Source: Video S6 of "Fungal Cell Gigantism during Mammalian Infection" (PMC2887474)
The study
The authors examine the size and structure of cells of the encapsulated fungal pathogen C. neoformans, and use live imaging to compare how fungal cells of different sizes interact with host phagocytic cells in culture.

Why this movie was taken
It is one of the movies with regular-sized yeast, for comparison with movies of much larger fungal cells. RAW264.7 mouse macrophage-like cells were plated in a 96-well plate overnight, then C. neoformans strain H99 (serotype A), grown overnight in Sabouraud medium, was added at 1 macrophage to 2 yeast. Transmitted light, single panel, no fluorescent marker; 20× objective, 37°C, 5% CO2. One picture every 5 min, shown at 5 pictures per second (1 s of video = 25 min); no clock is printed. The file repeats many frames. The printed scale bar is 50 µm; the caption gives a field width of 100 µm, which does not agree with the bar. A white arrow was added by the authors; the caption does not explain it.

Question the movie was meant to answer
How do macrophages and regular-sized yeast behave over time when kept together, and what becomes of the individual macrophages?

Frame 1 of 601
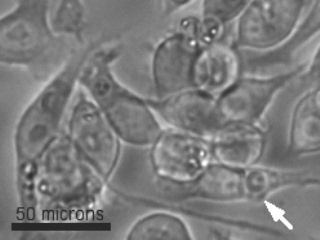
This is a contest between a professional phagocyte and a yeast that can survive inside it. RAW264.7 macrophages crawl on actin-driven protrusions, engulf particles into phagosomes and normally acidify these to kill what they hold; the line also divides in culture. The polysaccharide capsule of *C. neoformans* hinders uptake, and in other studies ingested yeast can persist, bud in acidic phagosomes, lyse the host or be expelled while the host survives. Following individual cells will show which of these fates occur here.

The macrophages are crowded and mostly look healthy: many are spread, with long tapering processes and visible nuclei. The arrowed macrophage holds a round, sharply walled body beside its nucleus, probably a yeast in a phagosome, so uptake seems to have preceded this frame. Similar smaller bodies in neighbours could be yeast or vacuoles, since nothing is labelled and the capsule itself is not resolved.

A few macrophages have rounded up and become refractile. Two contain dark bands across the middle, one of them in the close-up, which may be condensed chromosomes in mitosis; the granular one beside the arrowed cell could be dividing, stressed or dying. Later frames must decide between these, and whether the arrowed yeast is retained, buds or leaves.

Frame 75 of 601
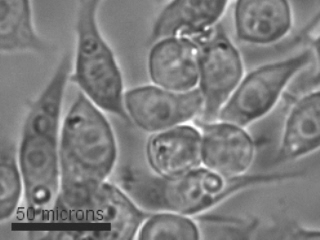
The macrophages are carrying their cargo while they crawl and change shape, and there is no visible lysis or clear expulsion. The macrophage left of the central cluster swings upright and elongates with its round inclusion still near its leading end, as expected if the inclusion lies in a phagosome. The arrowed cell shifts toward one side, then back, and still has its probable yeast. That body now lies at the cell margin beside smaller dark bodies, but bud, vacuole and early exit cannot be told apart.

The refractile upper cell soon flattened and spread as a single cell, while the lower banded cell lost its band without furrowing. Mitosis, suggested earlier, is therefore not supported for either. Rounding was probably temporary loss of adhesion. The granular neighbour is still round and intact, its granules rearranging, which argues against rapid death.

Several macrophages press around the small bodies at the top of the cluster. They may be probing them, but uptake is not shown.

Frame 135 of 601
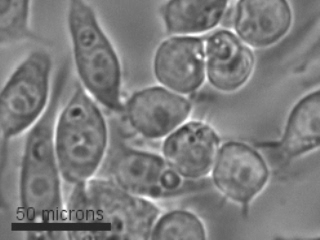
The macrophages keep probing and crawling without killing or clearly releasing their cargo. The arrowed macrophage pushes a broad, ruffled protrusion toward its left neighbour, then withdraws it, probably a cycle of actin-driven extension and failed adhesion. Its round inclusion stays with it and does not enlarge. The small dark body beside it also stays about the same size, which weakens the idea of a growing bud. The inclusion now sits against the granular neighbour, but contact alone does not show exit or transfer.

That neighbour briefly spreads a thin margin, rounds again and shifts sideways, keeping its dark bodies; such active movement argues further against it dying.

The macrophage at the top of the cluster shows the main change. It shortens and rounds as small refractile bodies appear over it, and ends with a large vacuole-like compartment containing some of them. This is probably uptake, although bodies lying on top would look similar. Each body is less than half as wide as the arrowed inclusion, so cell fragments, blebs or debris are likelier than whole yeast.

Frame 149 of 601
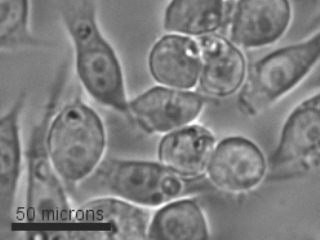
The macrophages keep remodelling their adhesions while ingested material stays put, with no visible lysis or release. The arrowed macrophage flattens and extends a broad, thin sheet away from its inclusion, which stays beside the nucleus at much the same size, as does the small dark body. That fits a phagosome holding a yeast that is neither budding visibly nor being broken down, though acidification and killing cannot be seen here. The granular neighbour slides a thin margin along the arrowed cell, showing again that it is alive, without taking the inclusion.

The central macrophage changes from rounded to spread, with a ruffled margin, whereas the one beside the granular cell draws in its tail and rounds up against it. A further macrophage crawls toward the cluster behind a ruffling front.

At the top, the vacuole-like compartment loses its clear outline and refractile bodies now sit where two macrophages touch. My earlier reading of probable uptake is therefore weaker: the bodies may be held between the cells or lie on them.

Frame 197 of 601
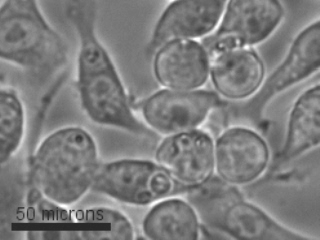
The macrophages keep sampling one another and the loose material without clear uptake, lysis or release. The macrophage to the right of the cluster pushes in against the upper round cells and the central one, then backs away, leaving a tapering process behind. This looks like contact-guided exploration: actin-driven advance, then retraction when adhesion does not hold.

The refractile bodies at the top shift between neighbouring macrophages, appear over the right-hand round cell, and end in the gap above it, while that cell regains a smooth outline. This further weakens the earlier reading of uptake; the bodies are more likely loosely held on cell surfaces, though brief internalisation cannot be excluded.

The arrowed macrophage narrows but keeps its inclusion. A brighter rim now surrounds it, perhaps a roomier phagosome, though a focus change could do the same. The smaller body beside it has not clearly grown. The macrophage to its left, also keeping its dark inclusion, broadens and its nuclear outline fades; this could be early rounding for mitosis, but no chromosomes are visible.

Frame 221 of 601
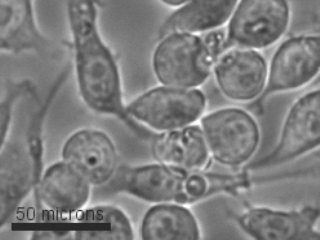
The macrophage to the left of the arrowed cell has divided, which bears out my earlier suggestion of mitotic rounding. It stays round, granular and without a clear nuclear outline for most of the interval, then elongates with a shallow furrow, and one picture later (about 5 min) is two touching round cells of similar size, as expected when an actomyosin ring closes. Its dark inclusion ends up in one daughter. A single phagosome cannot be shared, so one sister inherits this cargo and the other does not, an outcome also recorded for dividing J774 macrophages holding H99 yeast [PMC2535564]. Carrying it did not block division, although the dark body is under half as wide as the arrowed inclusion and may not be a whole yeast.

The arrowed macrophage pulls away from that neighbour and extends a process past its inclusion, with a ruffled tip. The inclusion and small body now bulge at the cell's edge but are not released.

At the top, refractile bodies remain between the cells; one lies at the edge of the right-hand round macrophage, either inside or on top. The macrophage beyond it retracts and shortens.

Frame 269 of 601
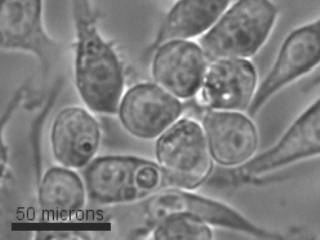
The right-hand round macrophage at the top now appears to gather in the loose refractile material, so my earlier reading that the bodies were merely held on surfaces needs revising for this cell. A ring-like compartment forms at its margin, a lobe containing bright bodies merges with its outline, and dark and bright bodies then lie well inside while the gap above empties. Actin-driven engulfment into one or more phagosomes would explain this order. Bright material reappears at its contact with the left neighbour, so uptake is incomplete or some has been lost; whether it includes yeast remains unclear.

The two daughters separate, and one keeps the dark inclusion within a clear halo, consistent with retention in a vacuole. Both remain largely rounded.

The arrowed macrophage withdraws its process and shortens. Its inclusion, previously bulging at the edge, is again surrounded by cytoplasm, which argues against exit under way. The inclusion widens by about 7%, which could be slow growth or swelling of a yeast, though a focus shift could add to it; the daughter's dark body stays the same width, and no bud forms. The granular neighbour broadens and remains active.

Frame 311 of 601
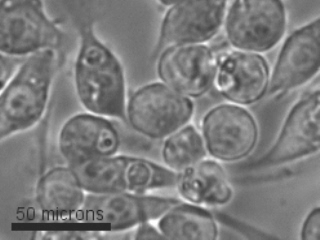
The granular macrophage beside the arrowed cell has probably divided, giving its long rounded phase a likely explanation. It stays one large round cell until late, then is abruptly replaced by two smaller touching bodies, as expected if a furrow closed. Most of its dark, ring-like bodies lie in the lower one, so cargo again seems unevenly inherited. That product is lobed and refractile; blebbing is common in cytokinesis, but dying fragmentation is not excluded, and no chromosomes were seen. Respreading would settle it.

The right-hand round macrophage at the top rearranges a curved, bright-edged compartment inside it, then bright bodies reappear at its contact with the left neighbour. Its hold on this material is thus incomplete, and expulsion or surface attachment remains possible.

The arrowed macrophage lengthens toward the new pair, keeping its inclusion at similar size; the small companion is no longer distinct, perhaps out of focus. The earlier daughter keeps its dark inclusion in a now roomier vacuole, suggesting phagosome swelling without release.

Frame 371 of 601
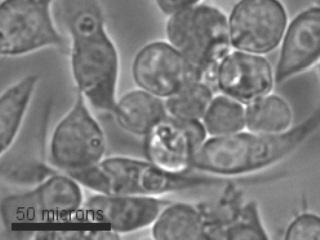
The macrophage population is growing within the contact: two more cells divide, neither carrying obvious cargo. The central macrophage goes first, giving a touching pair. The smooth round macrophage below the top phagocyte then shows a dark central band like a metaphase plate, elongates into two lobes and becomes two similar daughters. Long rounding here therefore often means mitosis.

The granular cell's division is now better supported. Its products lose their blebs and round off, with a ring-like body inside the upper one and others inside the lower, so both sisters inherited some cargo. The lower then spreads a thin, ruffled margin while the upper shrinks to a compact ball. Later one of them is compact and intensely refractile, still holding dark bodies. The spreading just before favours a living cell detached above the focal plane over a dying one; I cannot tell which sister it is, and no lysis or release is visible.

The arrowed macrophage stretches thin but retains its inclusion at similar size. The earlier daughter respreads into a teardrop, and the wide halo around its inclusion shrinks, so the vacuole swelling was reversible, unless focus changed. At the top, refractile bodies again lie outside the phagocyte as well as within, so clearance remains incomplete.

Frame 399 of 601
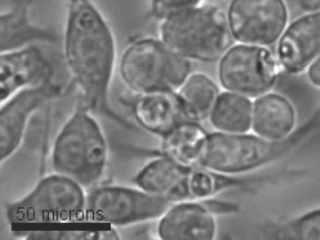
The granular cell's offspring now look alive and motile rather than dying. The intensely refractile one flattens against the arrowed macrophage, rounds up, thins to a crescent, then gathers into a granular round cell at the tip of the elongated neighbour. Such repeated respreading needs working actin and adhesion, so its brightness was probably detachment. A second granular cell rounds up just above it. These may be the two sisters, though crowding makes their identities uncertain.

The arrowed macrophage slowly lengthens and thins, then quickly withdraws its long rear process. Its inclusion, at similar size, now sits in the narrow opposite process, largely separated from the cell body but still enclosed: cargo is displaced by contraction, not visibly expelled.

The top phagocyte clears material from its left side and carries bright and dark bodies inside. Late on, a dark body reaches its right edge, bright material lies at the contact, and the neighbour there, now rounded, shows a ring-like inclusion. Transfer between macrophages, reported elsewhere for *Cryptococcus*, is possible, but so is separate uptake of loose material.

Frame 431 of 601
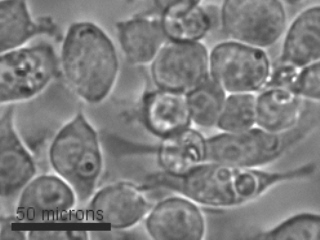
The macrophages keep cycling between spreading and rounding, and a heavily loaded one arrives. From the left a macrophage spreads into view with several dark, round bodies in its cytoplasm, each smaller than the arrowed inclusion, behind a thin advancing margin. A large load therefore does not stop it migrating, whether the bodies are yeast or dense vacuoles.

The arrowed macrophage broadens and brings its inclusion, still about the same size, back from the narrow process into the main cell outline, which again argues against expulsion. A smaller ring-like body now sits beside the inclusion: a vacuole, or perhaps the lost companion, but budding was not seen.

The large round macrophage at the top is soon replaced by two adjoining cells, probably another division. The tall spindle-shaped macrophage on the left withdraws its tail and becomes oval with no clear nucleus, possibly entering mitosis with its cargo.

The top phagocyte keeps one dark body, but refractile material persists outside it and reaches the edge of the daughter below. The right neighbour no longer shows its ring-like inclusion, so my suggestion of transfer is weakened; shared surface contact fits better.

The upper granular cell flattens and rounds again. The lower becomes pale, with bright curved bodies gathered at one side, and lies across the elongated neighbour's tail with its outline intact.

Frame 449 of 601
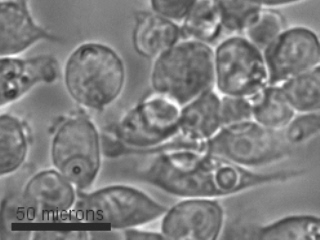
The phagocyte at the top again works refractile material into its margin, but does not securely clear it. Bright and dark bodies gather where it meets its right neighbours, its interior becomes coarsely mottled, and by the end several bodies crowd inside its edge while others remain in the crevice. Its dark body is no longer distinct, perhaps displaced or out of focus; digestion is not shown.

The oval macrophage on the left becomes fully round with its curved inclusion, strengthening the case for mitotic entry, though no chromosomes are visible. Behind the top phagocyte, a large round cell abruptly gives way to two smaller ones, probably another division.

The earlier daughter withdraws its tip, and the compartment around its dark body widens again, consistent with repeated, reversible vacuole swelling. The arrowed macrophage retains its inclusion without clear enlargement.

The two granular cells ride on their neighbours. The upper stays a bright ball while the smooth macrophage beneath it spreads to one side. The stripes that appear in the lower run in line with the tail of the elongated neighbour, so they are probably that tail seen through a rounded, loosely attached cell rather than a change within it. No rupture is seen.

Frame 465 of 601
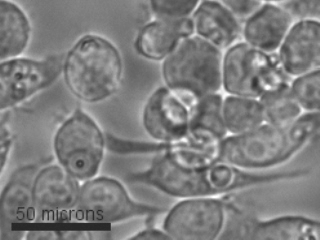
The top phagocyte still cannot keep hold of its refractile material. Its mottled interior clears as the bodies gather at its right margin, they reappear within its outline, then bulge into the crevice with its neighbours, leaving its left half smooth. Repeated cycles of membrane wrapping and release would explain this, although bodies riding over the cell surface would look similar. Secure uptake is still not shown.

The lower granular cell stays a compact, refractile body over the elongated neighbour's tail, whose dark taper emerges on the far side and points toward the inclusion-bearing daughter. The cell neither flattens nor breaks up, so there is no sign of death. Beneath the upper granular cell the smooth macrophage draws in its extension and rounds up, and the ball shifts onto the junction with the neighbours.

The round macrophage on the left has not divided, so its mitosis remains unproven. The daughter below becomes pear-shaped and keeps its dark body within a wide vacuole. The arrowed macrophage's inclusion shifts toward its upper edge, neither enlarging nor leaving; the small neighbouring ring is no longer distinct.

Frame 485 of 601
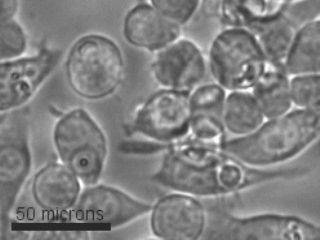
The top phagocyte now gives its best evidence of real uptake. It pulls away from the crevice, rounds up, and carries bright and dark bodies deep within a closed outline, rearranging them into a ring, as expected for phagosomes moved along the cytoskeleton. By the end they return to its lower right margin and bright material reappears at the contact, so retention remains uncertain.

The two granular cells still sit on top of their neighbours. The Y-shaped lines in the upper one match the junction of the cells beneath, and the lower one's stripes still follow the tail under it. Late on, the upper ball changes shape abruptly and rounds up again over the smooth macrophage, which extends to one side; no rupture is seen.

The large smooth cell shows a vague dark band, then a smaller cell takes its place: possible division, with sisters unclear. The round macrophage on the left still has no plate or furrow after well over an hour, so a slow mitosis and simple detachment both remain open. The arrowed macrophage and the earlier daughter retain unenlarged inclusions.

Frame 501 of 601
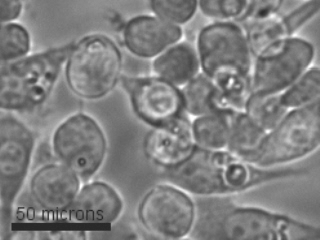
The top phagocyte loses its hold on the refractile material, so the previous frame's best evidence of uptake is now weaker. Bodies spill into the crevice, reappear within its outline, then collect in a separate, irregular, ruffled structure below it, while its own cytoplasm becomes smooth. That structure could be a small macrophage that has carried the material all along, or extruded contents; neither is resolved.

The elongated neighbour withdraws the tail that ran beneath the lower granular cell, and the stripes vanish with it, which confirms the overlap. That granular cell draws out of the crevice over the arrowed macrophage and rounds up with a small dark body inside, a coordinated contraction that argues it is alive. Under the upper granular cell, the smooth macrophage extends a process toward the round left macrophage, which still has no furrow.

Two smooth cells now lie where one oval cell stood, either a division or a flat neighbour rounding up. Another carrier has moved in below the arrowed cell, holding a short row of ring-like bodies.

The arrowed inclusion keeps its size; its darkening could be focus. The wide vacuole in the earlier daughter shrinks again, with its dark body retained.

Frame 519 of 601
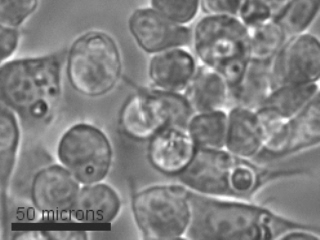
The top phagocyte recovers the refractile material and holds it for most of the interval, the strongest sign of uptake so far. The ruffled structure below it is drawn back within a smooth, closed outline early on, and the crevice empties. The contents then resolve into a bright-rimmed ring that moves deeper and a second, dark-centred ring in the tapering lower end, as expected if a mixed load is sorted into separate phagosomes. This weakens last frame's suggestion of a separate small macrophage, but whether either ring is a yeast, and whether it will stay, is unknown.

The upper granular cell slides off to the left late on, exposing the smooth macrophage beneath, which still reaches a thin process toward the round left macrophage. The lower granular cell stays round and intact.

The arrowed macrophage's inclusion and the bright rim around it keep the same width, so its compartment is neither swelling nor shrinking. The earlier daughter rounds up with its cargo retained; the round left macrophage still has no furrow.

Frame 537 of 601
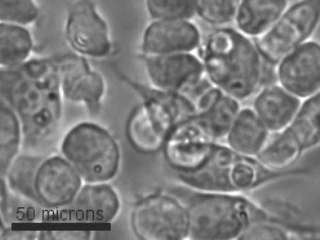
The round macrophage on the left finally divides, proving its long rounded phase was mitotic. It had been fully round for nearly two and a half hours when it elongates and pinches toward its lower end, then is quickly replaced by two touching cells. The upper daughter has a spiky, blebbing surface, as is common during cytokinesis, and keeps the curved inclusion; the lower is pale, without obvious cargo, and spreads into a lobed shape. Both then change shape actively, so carrying the cargo did not prevent division, although it may have slowed it.

The top phagocyte holds its main load throughout, strengthening the case for uptake. Its contents separate into two compartments at the left margin and a dark, slit-like body at the lower end, probably distinct phagosomes. Small bodies in the crevice outside show that clearance is still incomplete.

The granular cells shift over their neighbours without rupture, and a pale cell between them becomes more refractile, its inner lines probably being the borders of cells beneath. The arrowed macrophage's inclusion and its rim are unchanged, with no budding or exit.

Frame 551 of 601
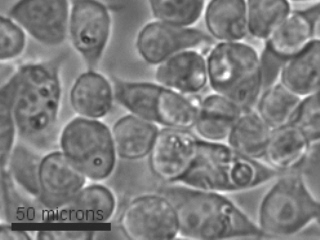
The pair from the recent division remain linked while they settle. The cargo-bearing sister smooths its blebs and becomes teardrop-shaped, its tip reaching the other, which rounds up without visible inclusions; the tip may include the remains of the cytokinetic bridge, or simply be a trailing tail. The blebbing was therefore transient, not a sign of death.

The top phagocyte rearranges its load again. Its smaller bright compartment moves to the left margin and disappears there, just as a bright body appears in the left neighbour facing it. This could be a hand-over, release followed by uptake, or an unrelated body coming into focus; passage itself was not seen. Its larger compartment and dark lower body stay inside.

Both granular cells lose refractility. The upper drops beside the earlier daughter as a smooth, round, grey cell, supporting detachment and resettling rather than death, and the smooth macrophage it rode on stretches out behind it. A small round cell below the phagocyte shows a straight dark band, possibly a metaphase plate or an overlapping edge. The arrowed macrophage keeps its inclusion, unenlarged.

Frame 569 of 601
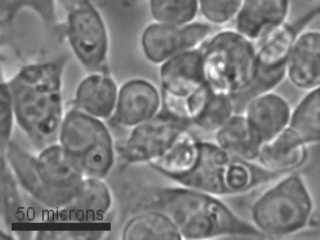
The top phagocyte still does not hold its main refractile load securely. The bright ring moves to its left margin, then bright and dark bodies bulge out as one rounded package at the junction with two neighbours, leaving the phagocyte smooth except for its dark slit-like body. The package next stretches along the contact and finally lies well within the phagocyte's outline again. Release and re-engulfment could explain this, but so could a small cell or remnant carried over its surface, an idea I had discounted too firmly. The left neighbour loses its bright body as the package emerges, so lasting hand-over is now unlikely.

The small cell beneath loses its dark band without furrowing, so the band was probably an overlapping edge, not a metaphase plate.

The cargo-bearing sister draws in its tapered tip but still touches its partner by a thin process. The lower granular cell shifts back over the arrowed macrophage without visible rupture. The arrowed inclusion stays the same size; its altered interior could be focus, and no bud or exit is seen.

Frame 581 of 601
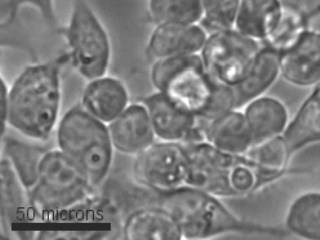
The macrophages mostly reposition and re-adhere over one another, and no lysis or expulsion is visible. The lower granular cell slides off the arrowed macrophage early and settles at its left end, becoming grey and flat with a thin margin and bright granules inside. Reattachment after riding on neighbours explains this, and it strongly supports that the cell is alive. The upper granular cell has probably recovered too: the round grey cell beside the earlier daughter shows a clear nucleus. The pale cell over the central macrophages does the opposite, balling up and turning brightly refractile; by itself this means detachment, not death.

The top phagocyte's bright material breaks up toward its left and lower margins, leaving bright bodies at the contacts, then reappears as a ring along the margin and finally deep inside. This repeats the earlier cycle, so release and re-engulfment are still not separable from surface movement.

The cargo-bearing sister rounds off its lower end and loses the thin link to its partner, probably completing their separation. The arrowed macrophage shortens, but its inclusion stays enclosed and unenlarged.

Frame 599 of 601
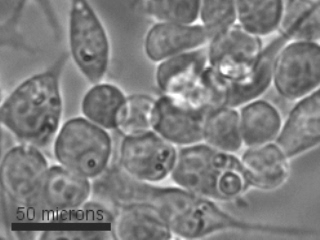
The lower granular cell completes its recovery and settles as an ordinary adherent macrophage beside the arrowed one. Its bright granules resolve into a few dark, ring-like bodies, probably the same inclusions now in focus, each less than half as wide as the arrowed one: small yeast or dense vacuoles. As it moves in, the smooth cell above it, probably the former upper granular cell, shifts and ends pale and bright-rimmed, overlapping its neighbours. Crowding has probably squeezed it up off the substrate again.

The bright ball over the central cells spreads into an irregular sheet crossed by the borders of cells beneath, again without rupture. The top phagocyte's bright material bulges into the crevice midway, then returns within its lower margin, so stable uptake remains unproven to the end.

The arrowed macrophage retracts its trailing process and shortens. Its inclusion stays enclosed beside a smaller ring, only slightly wider than at the start. The earlier daughter and the spindle-shaped sister keep their cargo too, as do the loaded macrophage on the left and the one below. Overall, these macrophages survive, move and divide while carrying probable yeast, with no clear killing, budding, host lysis or lasting expulsion.

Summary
RAW264.7 macrophages crawl and probe by extending and withdrawing actin-driven protrusions, and normally hold engulfed particles in phagosomes. The file shows 201 different pictures, each repeated three times; at the stated 5 min per picture the movie covers about 16.7 h. The same pictures are also deposited as Video S7, whose caption gives 2 min per picture (about 6.7 h) and intracellular replication, so absolute times carry that doubt.

The arrowed macrophage already holds a probable yeast at frame 1, so its uptake was not seen. That inclusion stays enclosed to frame 599 and widens only by about an eighth, while its host stretches, contracts and is overridden by neighbours. Carriage is compatible with division: a neighbour with a small dark inclusion divides between frames 219 and 221, the granular cell by frame 311, and another carrier, long rounded, by frame 525. At least four cells without obvious cargo divide between frames 335 and 449, and the culture becomes crowded. The granular cells, which looked sick, detach, ride over neighbours and resettle; one is flat and adherent by frame 599. A macrophage with several inclusions moves in from about frame 390. The top macrophage repeatedly gathers and loses refractile material, most convincingly holding it around frames 519-537. No lysis or clear expulsion is visible.

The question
The movie answers this partly. It shows well what becomes of several macrophages: they survive, move, keep their cargo and sometimes divide. Frames 1, 221, 431, 519 and 599 show the arrowed cell keeping its inclusion; frames 221 and 525 give the clearest divisions of carriers. Retention without visible killing or escape is therefore the main outcome here.

The fate of the yeast is less clear. Only the arrowed inclusion matches the size of the free yeast in Video S5; the dark bodies in the other carriers and the refractile bodies at the top are mostly less than half as wide. Nothing labels fungus, capsule, phagosome or viability, so the arrowed body could be a living non-dividing yeast, a dead one or another dense body. Uptake by the top macrophage is not proven, and this one field cannot give rates or the comparison with giant cells.

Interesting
1. Single cargo passes to one daughter (frames 221 and 525), while the granular cell's several bodies reach both sisters (around frame 330). In J774 cells, phagosome fusion biases yeast toward one daughter [PMC2535564]. Both single-cargo carriers also stayed rounded for roughly two hours before dividing, against under one hour for an uninfected-looking neighbour. I am fairly confident of the inheritance, less so that the cargo is yeast, and unsure of the delay. Labelled yeast in a chromosome- and membrane-tagged macrophage line would test this.

2. The arrowed inclusion widens by about 13-16% between frames 135 and 311, then levels off, and never visibly buds. It could be slow yeast growth followed by arrest, swelling, or partly focus; a body in a neighbour did not change. Small companions, seen intermittently, leave budding unresolved. Wall-stained yeast with a viability reporter, then recovery on plates, would separate these.

3. The clear space around the earlier daughter's inclusion widens and narrows (frames 311-501), whereas the rim around the arrowed inclusion stays constant late on. The phagosome may swell and shrink through fluid or membrane exchange. Confidence is moderate, since focus changes could mimic this. Confocal stacks with a phagosome-membrane marker and a pH reporter would decide.

